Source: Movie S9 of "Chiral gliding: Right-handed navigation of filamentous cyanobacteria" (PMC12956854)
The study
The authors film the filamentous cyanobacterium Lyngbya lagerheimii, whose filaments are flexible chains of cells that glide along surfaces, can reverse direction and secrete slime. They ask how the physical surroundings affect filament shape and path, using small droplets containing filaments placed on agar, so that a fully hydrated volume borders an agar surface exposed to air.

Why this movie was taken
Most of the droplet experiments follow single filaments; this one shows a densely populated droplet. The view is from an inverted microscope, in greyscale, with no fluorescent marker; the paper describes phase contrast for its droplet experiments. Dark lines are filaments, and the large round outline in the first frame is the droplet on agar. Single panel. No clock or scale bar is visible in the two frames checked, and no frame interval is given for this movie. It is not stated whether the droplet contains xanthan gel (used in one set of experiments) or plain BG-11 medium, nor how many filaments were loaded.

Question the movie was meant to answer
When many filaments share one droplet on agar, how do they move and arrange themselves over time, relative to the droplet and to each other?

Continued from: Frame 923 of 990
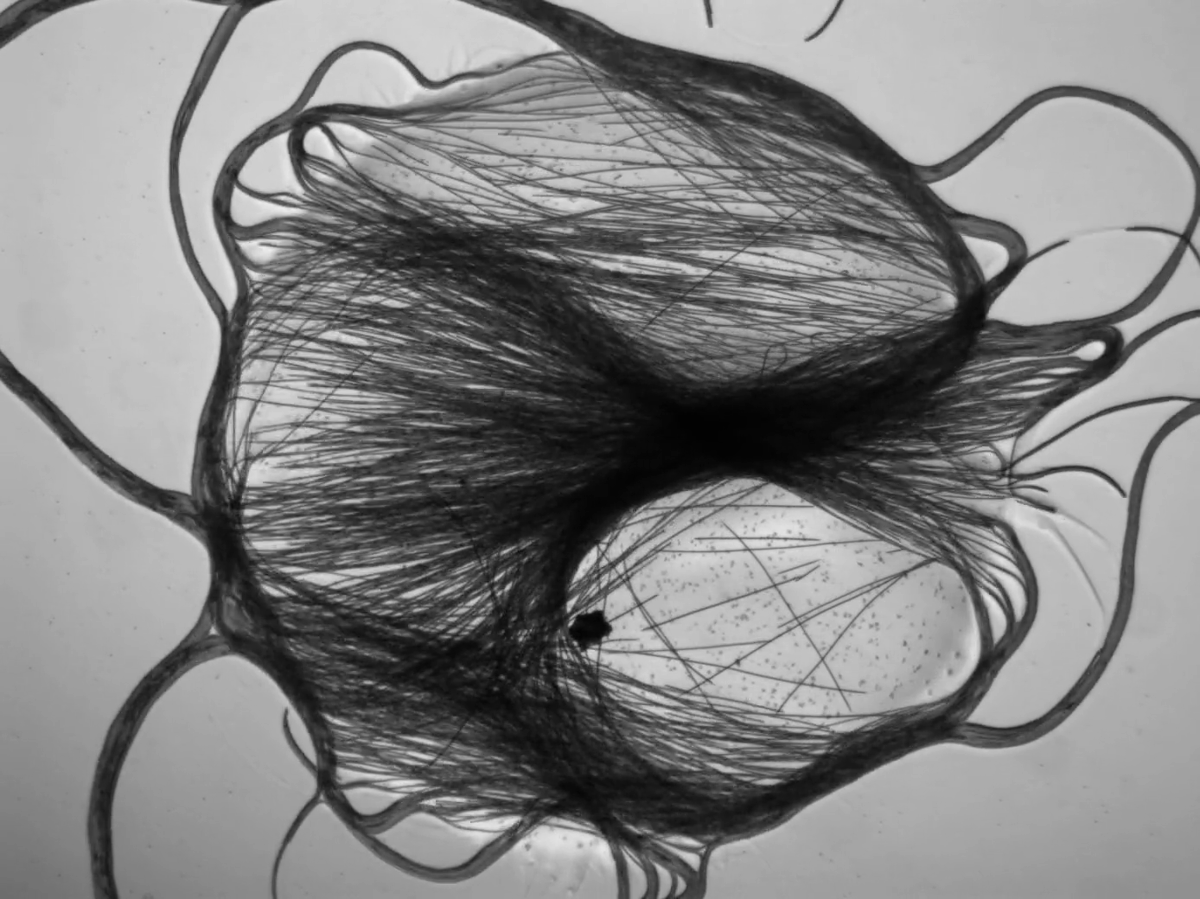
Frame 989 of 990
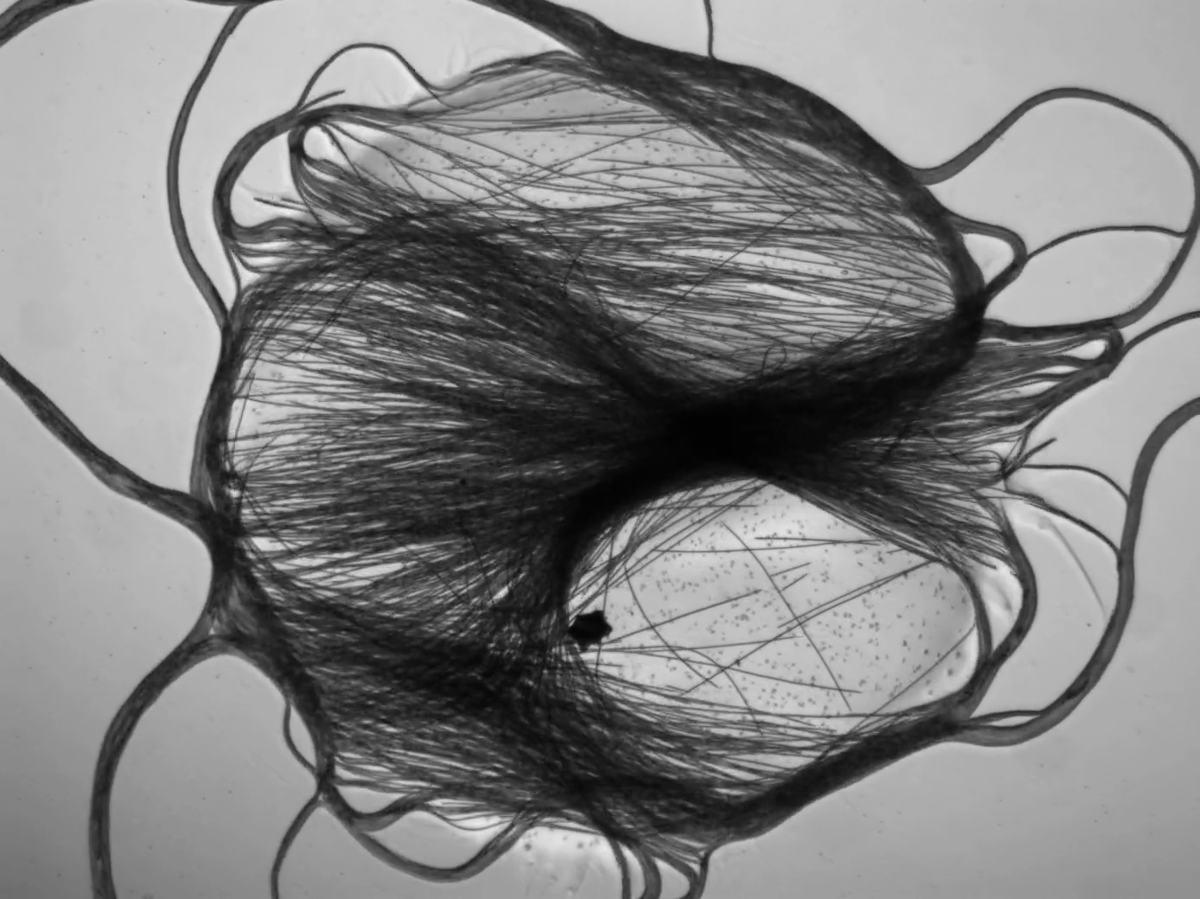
Filaments end the movie still moving through a network whose layout has largely settled but whose outer part is draining. Beyond the clump, a follower completes the crossing on the old trace, then its tail moves into the outer arc while yet another tip advances behind it and bridges the same gap, further evidence of a reusable slime or wetted track. Lower down, the long upper link breaks and retracts, probably by reversal, while two strands that had ended freely now reach the large arc.

Capture also continues elsewhere but stays reversible: a filament tip coming in from the agar meets the rim, draws back and rejoins it more than once, a neighbouring tip comes and goes, and near the bottom of the far side a free end rejoins the rim band. Beside the clearing, separate rim strands gather into fewer bands, as capillarity or shared slime would favour, though some may have drained away.

Immersed filaments keep changing places within the fan, and a new curl appears along its flank. An oblique strand by the particle still barely moves. No fully static arrangement forms: filaments now cover about two fifths less agar than when the outer network was largest, and the droplet is correspondingly darker, so the crowd has partly recirculated into it.

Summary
Lyngbya filaments glide as flexible chains and can apparently reverse, so a crowd keeps rearranging itself. Frame numbers are the only clock here. At frame 1, most filaments sit in one tangled clump. By frame 17, they glide out as fans and cross the droplet edge, first where the clump lies closest. Outside, paths that were straight in the droplet bend, mostly clockwise. By frames 27–49, followers thicken these arcs into bands, and some bands re-enter the droplet and splay into nearly straight strands. Capillary attraction, slime and wetted tracks probably bind and guide filaments on agar, while immersion removes the thin-film constraint. From frames 71 to 217, returning traffic crosses the fan and then sorts into aligned strands and bundles, with collisions, slime or tension as possible causes. The agar network is largest around frames 90–125. From then to frame 989 its main routes largely persist while loops open and close, but it drains: filaments cover about two fifths less agar, the clump-side lobe shrinks, and the droplet grows darker.

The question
The movie clearly shows the collective arrangement, but only partly explains it. The droplet edge does not contain the crowd: filaments leave (frame 17), gather into curved bands on agar (27–49), and re-enter and spread (37–71). Many bands end up running along the rim, so the edge becomes a hub linking an outer network of loops to an inner mesh of straighter, increasingly aligned strands (123–217). Later frames (319–989) show lasting routes with continuing exchange and a net shift back toward the droplet: recirculation rather than dispersal. Some filaments leave the field of view and growth cannot be excluded, so the return is inferred. The same study's sparse-droplet movie shows single filaments that are straighter inside and turn right outside, so crowding is not needed for turning; its evaporating-droplet movie shows filaments curling into circles once the liquid is gone, which supports the thin film as the cause. Individual filaments cannot be followed through thick bands, and frame interval, scale, filament number and medium are unknown, so speeds and the roles of capillarity, slime and collisions remain unresolved.

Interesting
1. Clockwise turning. Most arcs leaving all around the rim turn clockwise in this view (frames 17–49), with exceptions, and after one apparent reversal (79–89) the new leading end also turns clockwise. This could reflect rotation during gliding, which a companion movie is titled as showing; Phormidium also rotates about its axis as it glides on agar (PMC4284469). I am confident of the bias, less so of its cause here. Test: quantify curvature of isolated filaments, track rotation with surface beads, and image from the opposite side.

2. Reusable tracks. One faint trace on agar is re-occupied at least six times after it is first vacated (from frames 411, 593, 804, 857, 889 and 919), each time from the rim-loop end; some filaments cross to the outer arc and others turn back. Others leave the same spot on new courses (679, 825). This suggests spatial memory in slime or a wetted groove that guides without compelling. I am confident of reuse, less so of mechanism. Test: label slime, then compare fresh filaments on intact, enzyme-treated and mock-scored tracks.

3. Transient buckling. Immersed filaments form hairpins that later vanish, some within a few frames, near the particle (71–123), at the core's edge and within the fan (303–427, 551, 847). Cells may keep pushing against a blocked end, as in other gliding cyanobacteria that buckle on obstacles above a critical length (PMC11178357), or opposing ends may drive inward. I am moderately confident. Test: film single filaments meeting microfabricated obstacles, measuring bending stiffness and force.

